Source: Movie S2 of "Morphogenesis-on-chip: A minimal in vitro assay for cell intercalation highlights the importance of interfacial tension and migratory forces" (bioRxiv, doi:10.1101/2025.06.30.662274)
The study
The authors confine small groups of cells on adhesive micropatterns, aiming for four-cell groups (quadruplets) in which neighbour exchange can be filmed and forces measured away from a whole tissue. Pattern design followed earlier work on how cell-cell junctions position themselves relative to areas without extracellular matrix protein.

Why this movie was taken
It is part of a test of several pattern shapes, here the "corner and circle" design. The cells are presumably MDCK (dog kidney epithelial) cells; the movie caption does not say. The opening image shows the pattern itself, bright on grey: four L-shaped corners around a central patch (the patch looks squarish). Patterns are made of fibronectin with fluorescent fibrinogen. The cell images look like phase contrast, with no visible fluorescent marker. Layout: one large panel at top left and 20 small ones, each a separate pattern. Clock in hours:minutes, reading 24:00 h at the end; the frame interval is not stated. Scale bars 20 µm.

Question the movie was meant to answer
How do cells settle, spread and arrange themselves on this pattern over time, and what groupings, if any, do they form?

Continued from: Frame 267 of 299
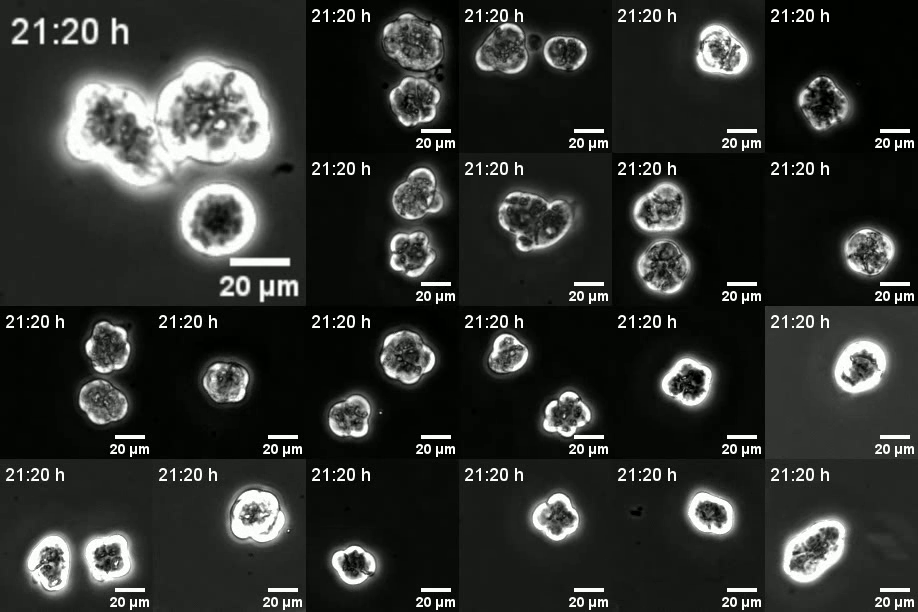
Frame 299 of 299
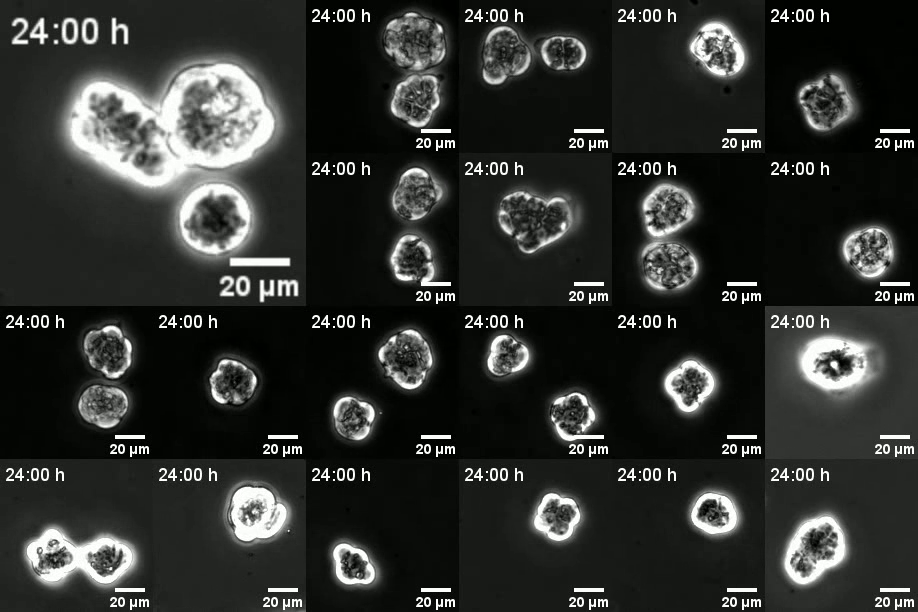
At 24 hours most cells remain in tall, haloed clumps, still choosing each other over fibronectin, though several clumps bridge two or three adhesive areas. In the large panel the triangular clump stays on the central patch and pressed against the biggest one throughout, making this their longest contact, over four hours. Cadherin adhesion has probably strengthened, but a boundary persists and they have not merged. The faint tapered margin is gone by 21:45, with the clump body still over the patch. The biggest clump smooths from a lobed dome into a nearly round disc by 23:35–24:00, again resembling compaction.

Elsewhere, the oval between central patch and one corner shifts sideways by about 11 µm from 23:05 and gains a diffuse fringe, ending between both corners of that side and the patch. Its direction fits a late reach for a further corner, though partial defocus could widen it. Two separate clumps approach by 22:15 and are joined through a narrow neck by 23:35. The clump over two corners and the patch ends heart-shaped, without a broad flat margin but still on all three.

No quadruplet ever spans the four corners. Probably the separated adhesive areas gave integrins too little hold against cortical tension and cell-cell adhesion; poor coating or pre-formed clumps could also contribute.

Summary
Cells on these islands must balance integrin grip on fibronectin against cortical tension and cell-cell adhesion, and here grip mostly loses. At 00:00 they are rounded bodies, many probably small clumps, on or beside corners or central patches. Through 24:00 most stay tall and haloed; clumps turn, raise and absorb lobes, and partly compact (04:45, 23:35–24:00), as expected of cohesive groups with a small foothold and active actomyosin.

A minority protrude across the bare gaps and keep what they reach. One clump stretches from its corner to the central patch from 06:45 to the end. Another crosses to a neighbouring corner at 10:10–10:30, spreads over the patch from 13:40 and covers all three areas to 24:00, though its thin margins become rounded lobes by 18:20. A third shifts from the patch toward a corner at 13:10–13:30. In the large panel the triangular clump reaches the patch at 19:15–19:45, moves onto it, and stays pressed against the biggest clump without merging.

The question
The movie answers this largely. Cells do not form a flat quadruplet across the four corners. They form compact, mobile clumps, usually one to three per pattern, seated on single corners or the central patch; a few bridge two or three areas. Comparing frame 1 with frames 49, 119, 193, 231 and 299 shows this.

Cell number is not clear. Several clumps show four lobes (frames 119, 193, 231), but lobe number changes as they turn, so compact quadruplets are possible but unproven. Separated adhesion is the likeliest cause: gaps measure about 16 µm from patch to corner and 19 µm between corners, and endothelial cells already struggle to cross 12 µm (PMC7511357). On the study's continuous square and cross, cells lie flat. In its design with a bar joining two corners, a clump in the large panel stays tall for over 14 hours away from the bar, then cells lie flat along the bar 75 minutes later, so general ill health is unlikely. Local coating and pre-formed clumps remain possible contributors.

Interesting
1. Clumps grow without spreading. The biggest clump in the large panel widens from about 29 to 35 µm (equivalent diameter) between 03:10 and 24:00, and most others gain 4–8 µm, while the round body beside it goes only from 22 to 24 µm. Cell-cell adhesion may support survival and division despite little matrix contact. Confidence is moderate: no cleavage was resolved, and stronger halos, flattening or swelling could contribute. Test with a nuclear marker, EdU and a caspase reporter.

2. Clumps can change or add footholds within half an hour. In one two-clump island a body on the central patch since 00:00 throws a thin sheet over a corner at 11:40 and has left the patch by 12:10; elsewhere a thin process precedes bridging at 10:10–10:20. Finding the next area may be the rare step, and advance quick once it is gripped. Confidence is fairly high for the moves, low for the mechanism. Test with paxillin and actin markers near the substrate.

3. Contact lifetime may depend on foothold. The pair in that same island touches for about 12 hours, then parts by 13:40 after one partner moves; the large-panel pair stays joined for over four hours once the triangular clump takes the patch. Confidence is low, given two examples and overlapping halos. Test with E-cadherin-GFP, calcium chelation and mild myosin inhibition.

